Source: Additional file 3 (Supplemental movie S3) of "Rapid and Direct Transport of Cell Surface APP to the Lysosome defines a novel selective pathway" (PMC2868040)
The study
The authors express tagged APP in cultured cells together with fluorescent markers of intracellular compartments, and use confocal microscopy to examine where APP is found and how APP labelled at the cell surface moves.

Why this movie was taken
It follows surface-labelled APP in a live Cos7 cell. The cell was transiently transfected with full-length wild-type APP carrying an extracellular HA tag and CFP (CFP not shown) and with LAMP1-mRFP, a lysosome marker (red). AlexaFluor 647-labelled anti-HA antibody was added to the medium, where it stayed during imaging; it is presumably the green channel, although the caption does not name its colour. Single panel, laser-scanning confocal, 37°C, about 2 frames per min; 65 frames, printed clock 0 to 36 min 7 s. Scale bar 5 µm. The paper does not identify individual structures in the frames.

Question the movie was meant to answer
Does the antibody signal change in position over time, when, and how does it relate to the LAMP1-mRFP signal?

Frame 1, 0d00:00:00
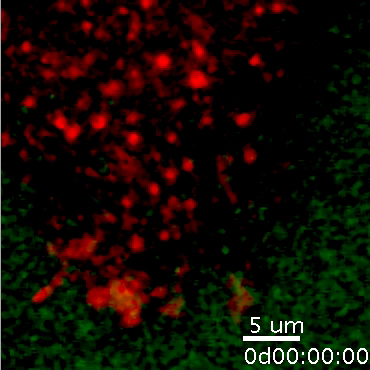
The system is the endolysosomal pathway of a Cos7 cell. APP is a single-pass membrane protein made in the ER and sent through the Golgi. In other work, some of it reaches the plasma membrane, is internalised and enters endosomes, from which it can be recycled, cleaved or delivered to lysosomes. The HA tag faces outward, so anti-HA antibody in the medium binds only APP exposed at the surface and should travel with it if the cell takes it up. LAMP1-mRFP marks the possible destination, late endosomes and lysosomes. The experiment asks whether surface APP reaches them, and how fast.

At clock zero the cell has taken up little antibody. Its lysosomes, many of them round and roughly 0.5 to 1.5 µm across, fill the cytoplasm and carry almost no antibody signal. The antibody instead forms a dim haze in the surrounding medium, which the cell body excludes. A few faint specks within the cell outline could be early endosomes, surface APP or noise. The two labels overlap mainly in irregular patches at the cell margin. These are probably folded membrane bearing bound antibody and some surface LAMP1, although lysosomes lying beneath labelled membrane would look similar, so this overlap alone does not show lysosomal delivery.

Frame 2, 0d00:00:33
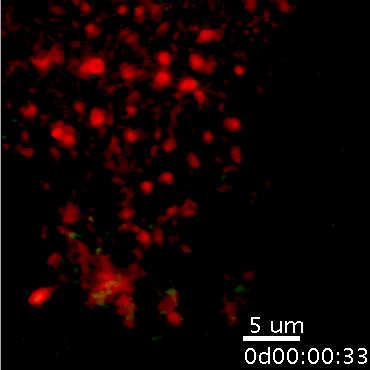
The lysosomes are in constant short-range motion, but they have still received no detectable surface-labelled APP. Those that can be matched between frames, including the close pair on the left, shifted by about 0.3 to 1 µm in 33 s. That fits tethered jiggling mixed with brief microtubule-based runs, though two time points cannot separate these. Others changed too much to follow, and a slight focus change could contribute.

The antibody haze outside the cell has almost vanished. Uptake cannot explain this, because a single cell could not clear the medium in half a minute and no matching signal appeared inside. Mixing of freshly added antibody, or a focus or detection change, is more likely. Most faint interior specks also disappeared, so some were probably noise. What remains is concentrated at the cell margin, as small puncta and patches partly overlapping LAMP1, consistent with antibody bound to surface APP or just entering early endosomes.

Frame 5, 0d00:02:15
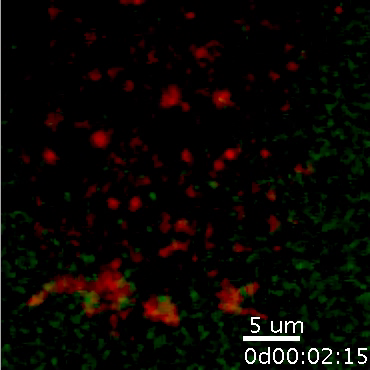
The cell shows no uptake of antibody-tagged APP that stands clear of background yet. By 2:15 a few compact antibody puncta, about 0.5 to 0.7 µm across and brighter than the haze outside, lie inside the cell outline. Most sit apart from LAMP1, as expected of early endosomes that have not met lysosomes, and other work shows endocytosis can load such endosomes within a minute or two. They are no more numerous than the faint specks at 0:00 and 1:41, though, so surface clusters or noise fit equally well. One or two lysosomes carry a weak antibody speck, too little to establish delivery.

At the margin, antibody spreads further over the LAMP1-rich patches, including the elongated one at the left that was nearly free of it at 0:33, so surface APP there is probably still binding antibody.

Many lysosomes and the fine LAMP1 network vanish abruptly between 1:41 and 2:15, leaving about half as many organelles, while the margin patches keep their area. This is probably a focus shift, not organelle loss. The medium haze returns at the same step, so focus may contribute to that as well.

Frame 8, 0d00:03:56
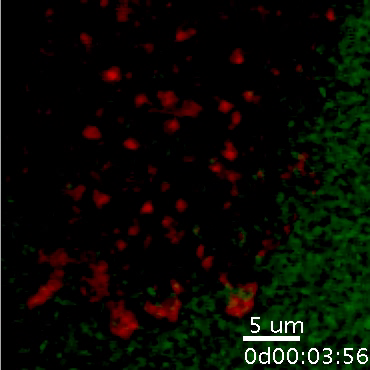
The cell has not built up a lasting internal pool of surface-labelled APP by 3:56. The compact interior antibody puncta of 2:15 were mostly gone by 2:49, and only a few faint ones appear now, some touching LAMP1. Endosomes could have left the focal plane, but brief surface clusters or noise fit equally well.

Antibody also fades from most LAMP1-rich margin patches by 2:49 and persists mainly in the one nearest the right edge. Release of tightly bound antibody this fast is unlikely, so a shift in focus probably contributes. The left patch breaks apart and reshapes within about half a minute, as either ruffling membrane or clustered, moving lysosomes might.

Antibody haze strengthens in every view, about threefold between 2:49 and 3:56, while the cell still excludes it, consistent with an intact plasma membrane. The number of lysosomes in view hardly changes over the same time, so antibody spreading through the medium is a likelier cause than further refocusing, and surface APP may still be meeting a rising antibody supply. Lysosomes keep rearranging; one now has a thin tail, perhaps a tubule or motion during the scan.

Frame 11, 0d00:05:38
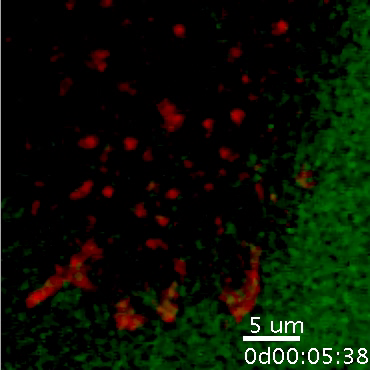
Surface-labelled APP is accumulating again at the cell margin, but its arrival at lysosomes inside is still not shown. The LAMP1-rich margin patches regain antibody by 4:30 and carry more of it by 5:38, including the left one. Such quick recovery supports a focus or detection change, rather than antibody release, behind the earlier fading. The medium haze, which nearly doubles between 3:56 and 5:38, could add overlap or feed more binding.

Deeper in the cell, a couple of small LAMP1 organelles carry faint antibody at 5:04 and again at 5:38. They cannot be confidently matched, as they would have moved over 1 µm between frames, and similar faint overlaps were already present at 1:41 and did not last. Early contact with endosomes is therefore possible, but chance overlap is as likely. Most lysosomes are still antibody-free.

The left patch draws together into a band, then branches while its outer tip stays put, as a ruffle on an anchored edge might. Two lysosomes on the left stay within about 1 µm, probably tethered, while central LAMP1 structures string out, scatter and reappear as a clump, through clustering or movement in and out of focus.

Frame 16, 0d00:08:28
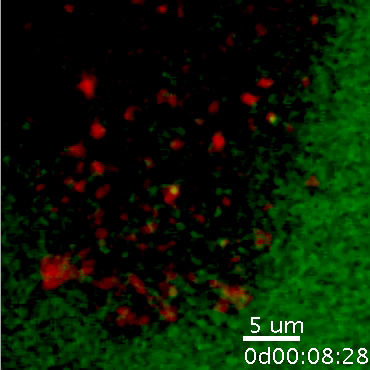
Surface-labelled APP now appears to be meeting lysosomes inside the cell. One LAMP1 organelle in the central cytoplasm stays within about 1 µm from 7:20 to 8:28 and has antibody against it in all three frames: at one side, then as a neighbouring punctum, finally as a spot brighter than the medium haze overlapping its edge. Such repeated contact makes chance overlap less likely than it was at 5:38. The antibody stays at one edge instead of filling the organelle, so an endosome is probably docking or only partly fusing. A second LAMP1 organelle, near the right margin, carries a similar bright spot at 8:28, but only then.

Antibody specks also become more numerous inside the margin, consistent with ongoing endocytosis, although stronger haze or a focus shift could add some. Most lysosomes remain unlabelled.

The left margin patch shortens into a compact clump and its outer tip withdraws by roughly 2 µm, so the anchorage I suggested was temporary at best. A folding ruffle or regrouping lysosomes could explain this.

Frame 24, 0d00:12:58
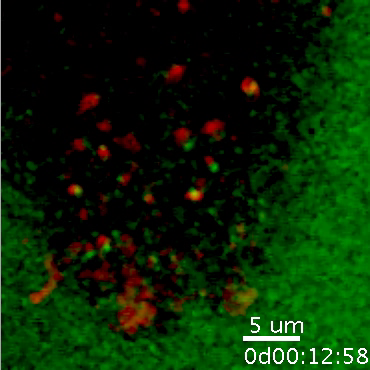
The cell is now clearly internalising surface-labelled APP, and some of it is reaching lysosomes. The bright interior puncta that first appeared at 8:28 become regular by 9:01 to 9:35, most of them on or against LAMP1. By 10:09 several are LAMP1-free, as endosomes would be, and haze or focus alone no longer explains them. By 12:58 at least three sit against lysosomes and about five lysosomes carry overlapping antibody, although many remain unlabelled. In neuronal SN56 cells, antibody-bound APP can also enter large vesicles that fuse directly with lysosomes [PMC4501290], so the LAMP1-free puncta need not be classical early endosomes.

The clearest case is a lysosome near the right side that stays within about 1 µm from 10:09. Antibody lies beside it at first, then overlaps it from 11:17 through 12:58, suggesting docking, with fusion or partial content transfer possible but beyond confocal resolution. The central organelle I followed to 8:28 can probably be traced to 11:51 in steps of about 1 µm or less. Its antibody overlaps it at 9:35, dims at 10:09 and is bright at its edge or over it again from 10:43, so that contact probably lasted minutes.

The left margin patch becomes a thin, antibody-bearing strand extending outward, favouring folded or retracting plasma membrane over clustered lysosomes.

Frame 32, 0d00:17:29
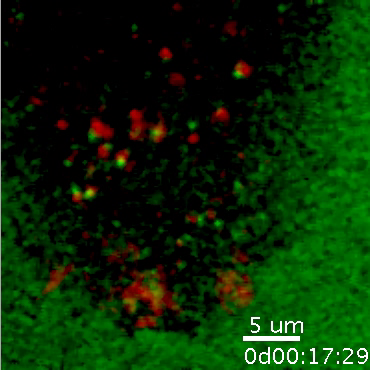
The cell is bringing surface-labelled APP to more of its lysosomes, and some contacts now persist for minutes. By 17:29 roughly eight interior lysosomes have antibody on or against them, up from about five. On the left, one remains within about 1.5 µm of its 12:58 position and carries antibody throughout. A larger neighbour is antibody-free at 13:32, gains a weak spot by 14:40 and has a clear one from 16:21 to 17:29, when it sits at the organelle's edge. Such persistence, and an association several times more frequent than scattered puncta would give, make chance overlap unlikely.

The antibody still occupies one part of each organelle. On the right-side lysosome I followed earlier, it keeps changing side: above at 14:06, below at 15:14 and 15:48, above at 16:55 and below again by 17:29, usually 0.4 to 0.8 µm from the centre of the LAMP1 signal. Lasting attachment without even mixing fits this best. A docked, tumbling endosome, brief partial fusion or antibody clustered inside would all serve.

LAMP1-free antibody puncta remain, probably endosomes supplying more APP. The left margin strand has shortened into a spindle, as retracting membrane might.

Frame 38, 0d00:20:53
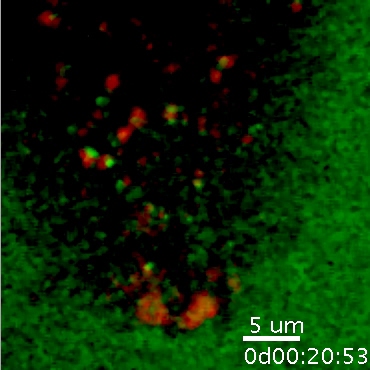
The lysosomes are keeping surface-labelled APP with them, although the number carrying it has roughly levelled off since 17:29. On the left, two neighbouring lysosomes hold antibody in every frame to 19:45, draw together into one elongated profile at 19:11, and keep their antibody as they shift. This shared movement makes tethering or delivery more likely than passing contact. Another antibody-bearing pair comes close by 19:45, so the brightly labelled pair about 3 µm deeper at 20:53 may not be the original one.

Antibody still occupies parts of lysosomes. Near the right side, what is probably the lysosome followed earlier has its antibody spot beside it at 19:11, little at 19:45, then overlapping antibody again by 20:19. Docking and separation, partial fusion, or rotation and focus could explain this.

The left margin strand breaks up by 18:37, and the remaining patches regroup into two compact, antibody-bearing clumps joined by a thin bridge, probably folding membrane at a retracting edge, although clustered lysosomes remain possible.

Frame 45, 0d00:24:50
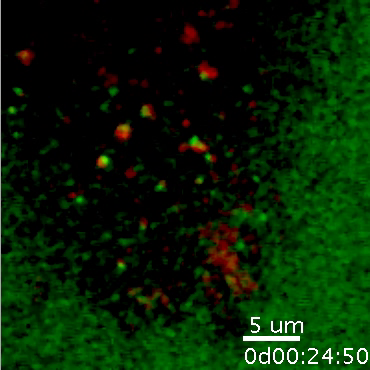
The lysosomes keep their surface-labelled APP, but the number carrying it has not risen since 17:29. About eight or nine interior LAMP1 organelles have antibody on or against them in most views, and the ten or so at 24:50 fall within the view-to-view variation. Antibody puncta do become more numerous, and the extra ones are mostly LAMP1-free, so uptake is probably outpacing contact with lysosomes in this plane. Some small lysosomes carry antibody over much of their profile, while larger ones still have it at one side. Complete overlap could mean shared contents or an endosome lying above or below.

The association is lasting. On the left, one of the antibody-bearing pair can be followed in steps of about 1 µm or less from 20:53 to 24:50, with antibody on it throughout. This lysosome and two deeper ones shift less than about 1 µm between 23:42 and 24:50 and keep antibody, which favours stable docking or partial fusion over passing contact.

The two margin clumps merge by 21:27, one rounds into a mass about 4 µm across at 22:34, then it opens by 23:42 into a lacy strand reaching inward along the right margin. Such rapid refolding fits a ruffle better than clustered lysosomes. Its antibody also weakens, perhaps as membrane unfolds or leaves focus.

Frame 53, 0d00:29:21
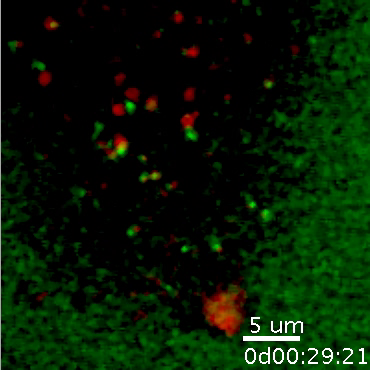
The cell is keeping surface-labelled APP with its lysosomes, but much of it still does not mix evenly with LAMP1. One deep central association can probably be followed throughout, shifting about 1 µm or less between most views and about 2 µm by 28:47. Its antibody overlaps LAMP1 extensively at 25:24 and 26:32, lies at its edge at 27:06 and 27:40, overlaps again at 28:47, then sits beside it at 29:21. A docked endosome tumbling with its lysosome, or antibody in one part of a shared organelle, would explain this. Near-complete overlap in a single view is therefore weak evidence for content mixing.

On the left, two antibody-bearing lysosomes draw together by 27:06 and cluster, as tethering or early fusion might do. About a dozen lysosomes now have antibody on or beside them in a typical view, up from eight or nine over the previous four minutes, although only about nine do at 29:21 and several large ones remain free. The puncta are also brighter and cover more of the interior than at 22:00, so labelled APP is still accumulating inside.

The margin strand scatters by 27:40, then gathers into an antibody-bearing mass about 4 µm across at the edge, probably refolding membrane.

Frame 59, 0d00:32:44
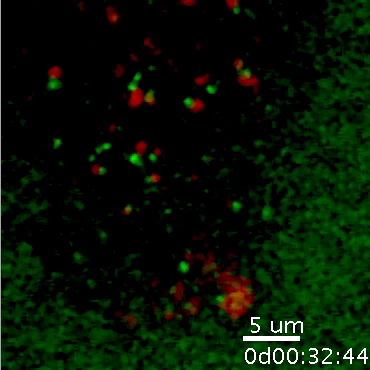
The lysosomes are holding surface-labelled APP close, but several remain beside it instead of taking it fully into the LAMP1 compartment. On the left, antibody sits next to one lysosome at 29:21, overlaps it from 30:29 to 31:37, then lies beside it again by 32:44, while the pair shifts only about 1 µm between most views. In the central cytoplasm, an apparent second pair stays together as its antibody moves around the lysosome, parting by about 1.5 µm at 31:03 and meeting it again by 32:10. Tethered, tumbling endosomes would explain this, with overlap when one lies above the other. The offsets point in different directions in the same view, so a shift of the whole field between channels cannot produce them. Movement of single organelles between channel scans could still add some, and brief partial fusion remains possible.

Roughly ten lysosomes still bear antibody, so there is no net gain. About half of the bright interior puncta now lie clear of LAMP1, a larger share than in the previous interval, so partners may be separating or new endosomes arriving. The margin mass elongates by 30:29, splits at 31:03 and ends as a lacy clump with patches along the edge, probably a ruffle unfolding.

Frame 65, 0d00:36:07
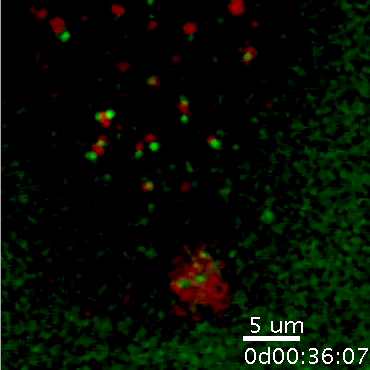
The movie ends with most bright surface-labelled APP inside the cell held on or against lysosomes. At 36:07 about a dozen carry antibody, little changed over the last ten minutes. From 33:18 onward roughly three-quarters of the bright interior puncta touch LAMP1 in most views, whereas about half did in the preceding few minutes. Endosomes meeting lysosomes again would explain this, although a similar share was already in contact around 17:29. Offset and overlapping signals remain mixed, so full content transfer is unproven.

The left pair, if matched correctly, moves about 4 µm away from the lower margin. Its antibody trails LAMP1 by about 2 µm at 34:26, then overlaps by 35:00: a loosened tether followed by renewed contact, or fast transport between channel scans.

The margin patches gather by 35:00 into a LAMP1 mass about 5 µm across that shifts inward. It loses nearly all its diffuse antibody between 33:52 and 36:07, far more than the medium haze does, so clustered lysosomes become more plausible than I allowed in favouring a ruffle. A persistent neighbouring antibody punctum probably comes to overlap this mass by 36:07, perhaps an endosome meeting the cluster.

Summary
Anti-HA antibody binds APP at the surface of this Cos7 cell, and endocytosis can carry the complex to endosomes that meet LAMP1-positive late endosomes and lysosomes. At 0:00 the cell has many lysosomes, almost all antibody-free; antibody lies in the medium and over LAMP1-rich patches at the margin. Until about 7 min, interior puncta are faint and transient. Bright ones first appear at 8:28, on LAMP1 organelles, and LAMP1-free ones are frequent by 10:09. One central lysosome probably keeps antibody against it from 7:20 to 11:51. About five lysosomes carry overlapping antibody by 12:58 and eight to ten have it on or against them by 17:29. The number stays near nine until about 25 min, then settles near ten to twelve, some associations lasting minutes. Total antibody in interior puncta rises until about 25 min. Antibody often shifts between overlapping a lysosome and sitting beside it, so docking, partial fusion and uneven content remain possible. Meanwhile the margin patches repeatedly reshape and end as one LAMP1 mass. Visible LAMP1 structures fall sharply between 1:41 and 2:15 and then slowly halve. The brightest that remain dim only slightly after that first step, so loss from the focal plane is likelier than bleaching.

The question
Yes, the antibody signal changes position. It is mostly outside or at the margin at 0:00 and 3:56, lies in interior puncta from about 8:30, and is on or beside several lysosomes by 12:58. From about 15 min to the end, half to three-quarters of the bright interior puncta touch LAMP1, against roughly one in ten expected from the area LAMP1 covers. The movie therefore answers the question partly: timing and lysosomal association are clear, but delivery into lysosomes is not, because many signals sit side by side, as at 36:07. Antibody haze in the medium rises until about 13 min and later falls, so rising supply could delay the onset. Yet in the paper's other Cos7 movie, where the haze is strong from the start, interior puncta also increase only after about 14 min. One confocal plane, sparse sampling and possible organelle movement between channel scans limit tracking. The signal reports antibody, presumably still bound to APP. Antibody may itself promote uptake: in SN56 cells it tripled the share of surface-labelled APP found with LAMP1 at 15 min [PMC4501290].

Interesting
First, antibody stays at one side of many lysosomes and moves around some for minutes (12:58 to 36:07), typically about 0.5 µm from the LAMP1 centre and in no common direction, so misaligned channels do not explain it. This could mean tethered endosomes, kiss-and-run fusion or a separate domain within one organelle. I am confident of the pattern, less of its cause. Simultaneous two-channel 3D imaging with an early endosome marker, or correlative electron microscopy, would test it. The route is also open: the same markers with a macropinocytosis block would show whether APP here bypasses early endosomes, as reported in SN56 cells [PMC4501290].

Second, LAMP1-rich margin patches become one mass about 5 µm across by 35:00 and lose nearly all their diffuse antibody by 36:07. This could be lysosomes clustering or plasma membrane folding. The gathering is clear, its identity uncertain. A membrane dye, surface LAMP1 antibody, and disrupting actin or microtubules would help separate these.

Third, lysosomes with and without antibody coexist to the end, including large antibody-free ones at 36:07. Fusion competence may differ, or some may not yet have met an endosome. I am moderately sure of the difference, since labelled cargo could lie out of focus. Volume imaging with pH and protease probes and a second endocytic cargo would test it.

